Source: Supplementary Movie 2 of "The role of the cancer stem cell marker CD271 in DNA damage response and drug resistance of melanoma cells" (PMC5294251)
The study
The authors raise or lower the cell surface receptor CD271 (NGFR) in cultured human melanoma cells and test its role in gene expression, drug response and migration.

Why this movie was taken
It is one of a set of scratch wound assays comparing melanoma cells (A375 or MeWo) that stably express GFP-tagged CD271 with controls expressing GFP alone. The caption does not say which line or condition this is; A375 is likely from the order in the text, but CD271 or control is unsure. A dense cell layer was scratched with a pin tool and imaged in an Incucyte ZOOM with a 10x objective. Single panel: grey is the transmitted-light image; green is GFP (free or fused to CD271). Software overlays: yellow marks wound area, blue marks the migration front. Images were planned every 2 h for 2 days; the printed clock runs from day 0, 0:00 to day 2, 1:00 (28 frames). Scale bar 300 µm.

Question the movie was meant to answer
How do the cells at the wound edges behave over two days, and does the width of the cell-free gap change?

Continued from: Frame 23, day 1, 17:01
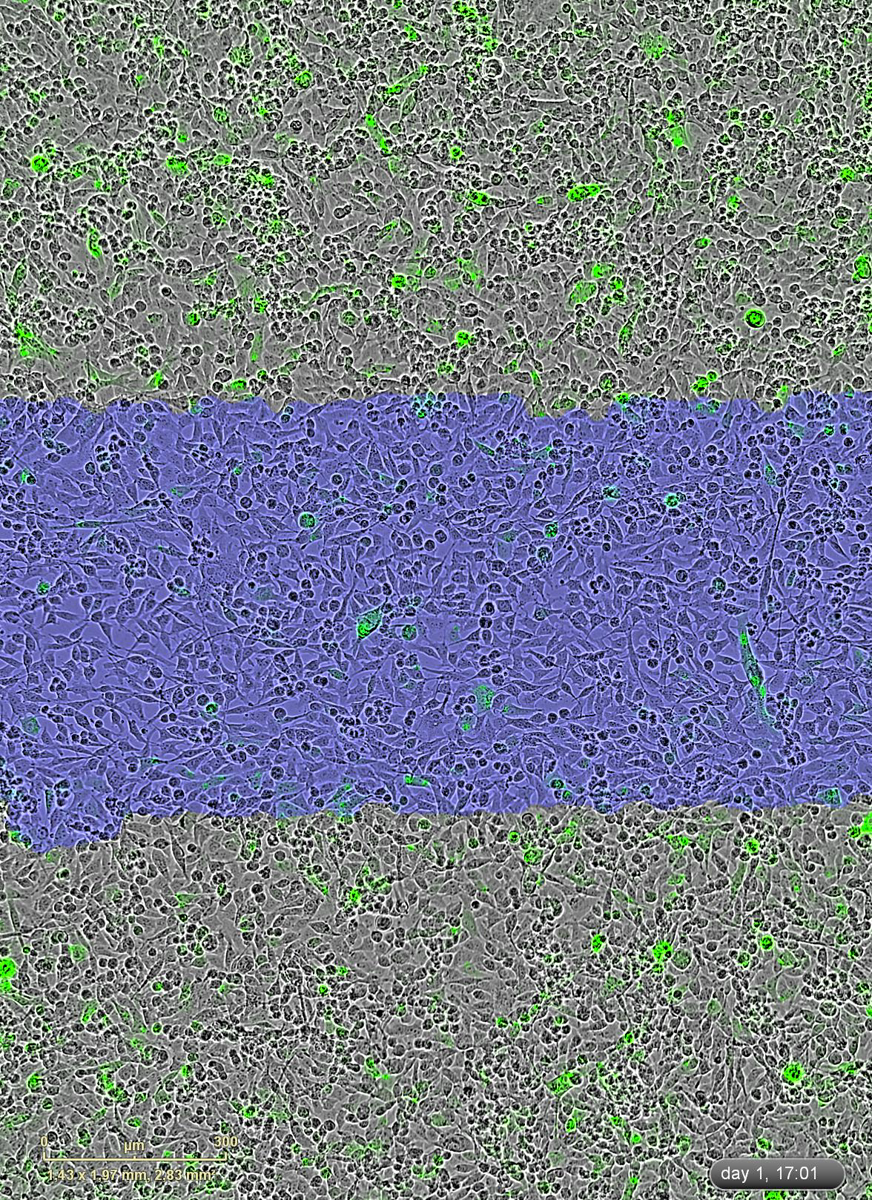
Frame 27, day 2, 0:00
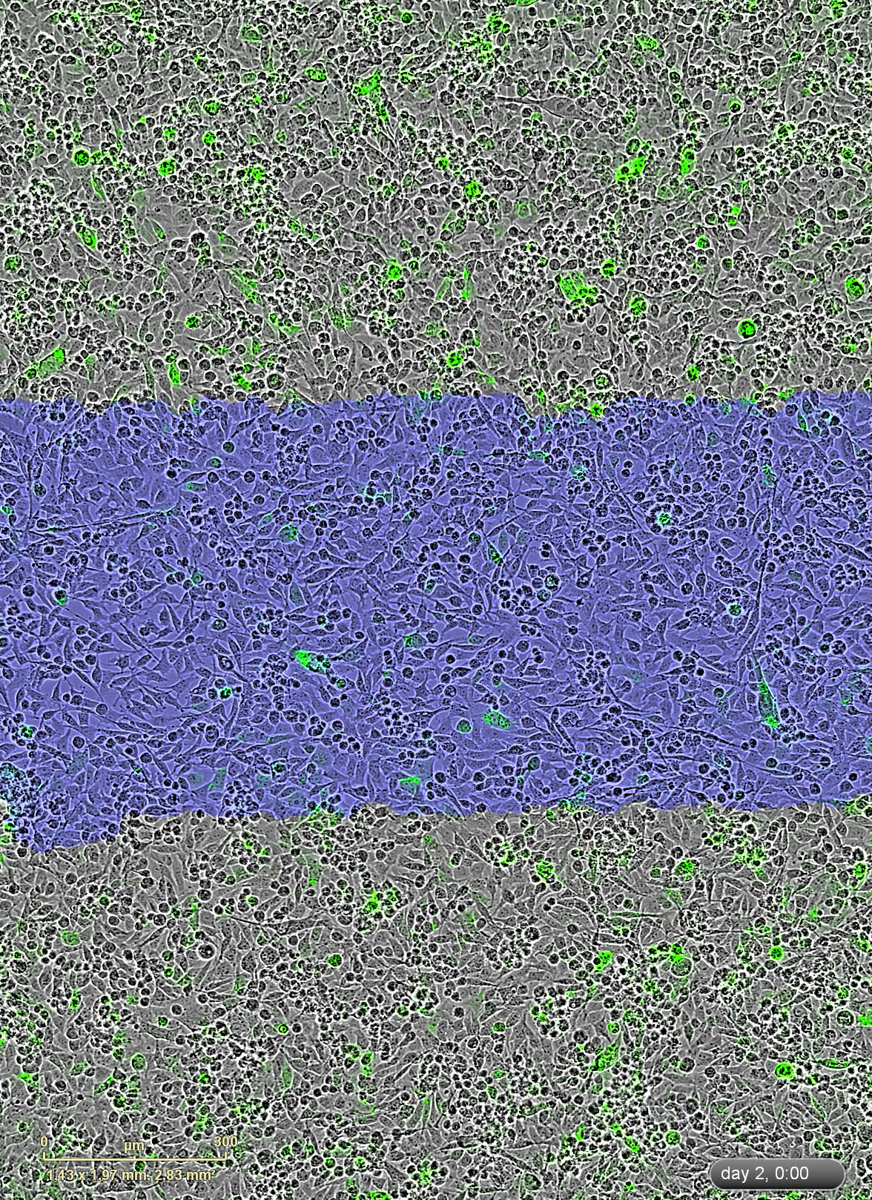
The melanoma cells continue to crowd the healed area, and more of them sit as round cells in clusters that look piled on the flat layer. This shift occurs in both sheets and, less strongly, in the former wound, where spindles are still commoner. Several clusters in the upper sheet stay in place for all seven hours, so they are not just brief mitoses. Probably, continuing division outpaces available substrate, leaving daughters or loosely adherent cells unable to spread, though dying cells could contribute.

One elongated GFP-bright cell in the upper sheet appears to draw in and round up between 19:01 and 23:01. The large round bright cell stays round, strengthening my doubt about mitosis.

The midline GFP-bright cell crawls roughly 115 µm, mainly before 23:01, so its earlier slowing was not lasting confinement by neighbours. The opposite bright cell shortens from about 180 to 130 µm, mainly by pulling in its midline-facing end, so its stretch toward the midline was temporary.

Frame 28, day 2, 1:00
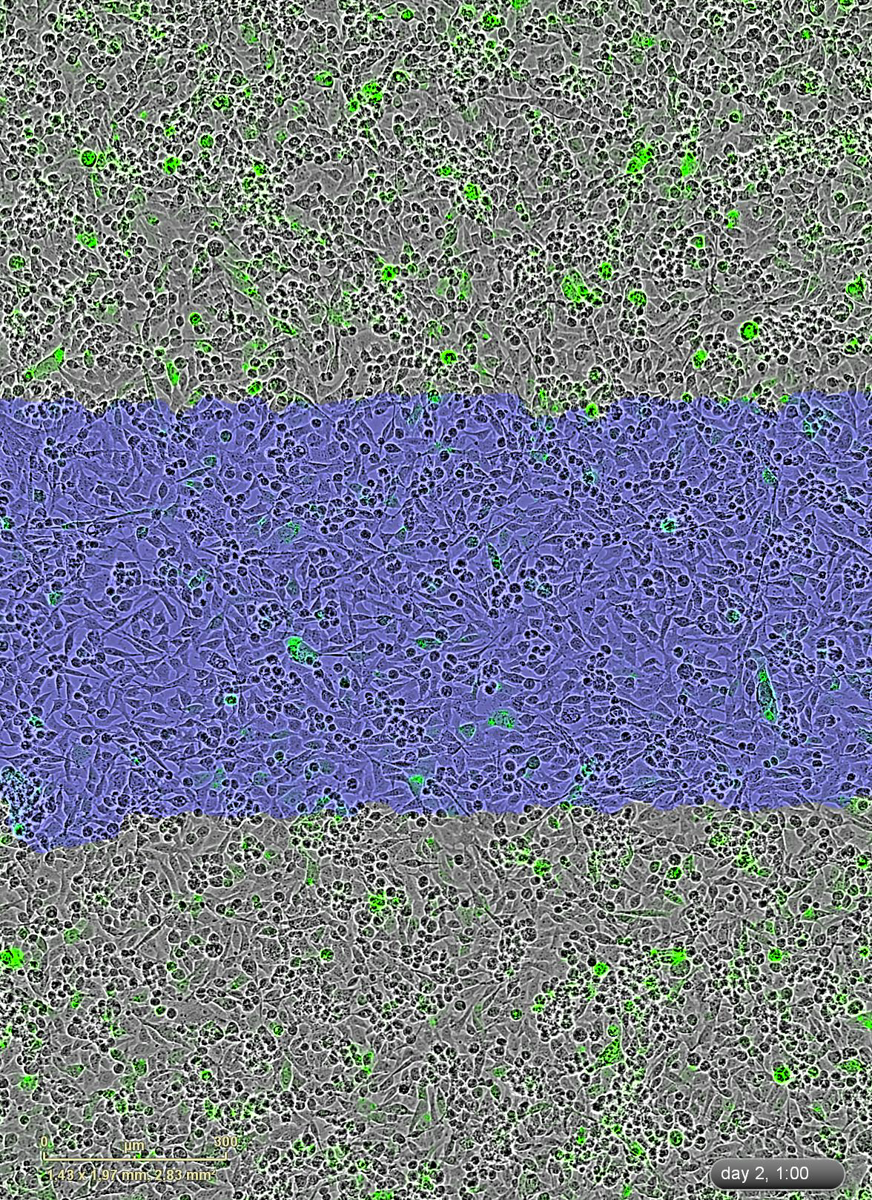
The melanoma layer changes little in this last hour, as expected once the wound is filled: no gap reopens, and cells only shuffle among neighbours. The midline GFP-bright cell still crawls, about 25 µm, so crowding has not made it stationary. The opposite bright cell stays nearly in place, and the large round one remains round.

Several round-cell clusters inside the former wound persist, so they too are probably more than brief mitoses. Just behind the upper margin, a GFP-bright cell that was angular at 23:01 and nearly round at 0:00 is still round now; mitotic entry, detachment or early death could each explain this.

Over two days, rapid crawling brought the fronts together by about 19 hours, then redistribution and probably division filled the remaining openings. Early closure therefore reflects mainly migration, and later density also growth. A companion movie (Supplementary Movie 1) shows similar-looking cells that start about 720 µm apart and still have open patches at this time. There GFP fills many cells more evenly, nuclei included, whereas here it often clumps beside unlabelled nuclei. Faster closure and clumped GFP would both fit the CD271 fusion here and free GFP there, but neither movie is labelled, so this stays an inference.

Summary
Scratching human melanoma cells, probably A375, leaves two dense sheets facing a cell-free strip about 700 µm wide. Border cells respond by spreading and crawling, probably using actin-driven lamellae and integrin grip. The gap falls to about 320 µm by 7:01 and 190 µm by 11:01, too early for division alone to explain it. The fronts loosen as they advance, and outlying cells form the first, temporary bridge at 11:01. Closure slows from about 70 to 30 µm per hour, pauses between 13:01 and 15:01, then resumes to leave about 65 µm at 17:01. Cells from both sides meet by about 19:01, but as an open network whose bare patches shrink over the next day. Cells then move among neighbours instead of as fronts: a GFP-bright midline cell stalls, then travels mostly parallel to the wound. From day 1, 9:01 to the end, crowding dominates and round-cell clusters increase, probably through continued division, with detachment or death as alternatives. Weak adhesion and loss of the free edge would explain this sequence, but neither junctions nor signalling is visible.

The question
The edge cells spread, crawl in partly as individuals, and close the gap. Its width falls from about 700 µm to zero, as scored by the software, between 0:00 and 19:01, with 7:01, 11:01 and 17:01 showing the decline. The movie answers this clearly for the wound as a whole. It answers only partly when closure is complete, because bare patches remain at 19:01 and day 1, 1:00, and become small only by day 1, 9:01 to 17:01. It also cannot cleanly separate migration from division after the first hours. Whether CD271 changes closure is not answered by this movie alone. A companion movie (Supplementary Movie 1) of similar-looking cells with more diffuse GFP starts about 720 µm apart and still has open patches at day 2, 1:00. That pair would fit reports that forced CD271 speeds entry of melanoma cells into scratch wounds (PMC7564075), with this movie as the CD271 fusion, but the labels are missing and one field of each is too little to settle it.

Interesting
1. The first bridge, built around outlying cells, is lost by 13:01, and closure pauses for about two hours. Contacts may be too weak to hold cells together. I am confident the bridge broke, but unsure why, and part of the pause may come from how scattered cells are scored. Imaging a membrane marker with labelled N-cadherin every 5 to 10 minutes would show whether junctions form and fail.

2. Round-cell clusters accumulate, and several persist for hours, too long for ordinary mitosis. Crowded daughters may pile up, or cells may be detaching or dying. I am confident of the persistence, but not the cause. A nuclear or cell-cycle reporter, a caspase dye and a gentle wash with replating would distinguish these.

3. GFP-bright cells behave differently: one crawls along the midline, the opposite one repeatedly reshapes with little travel, and a large one stays round. Brightness may not set motility, or cell state may override it. With so few cells, my confidence is low. Tracking many cells against GFP level in both lines, with surface CD271 and DNA content measured, would test this.

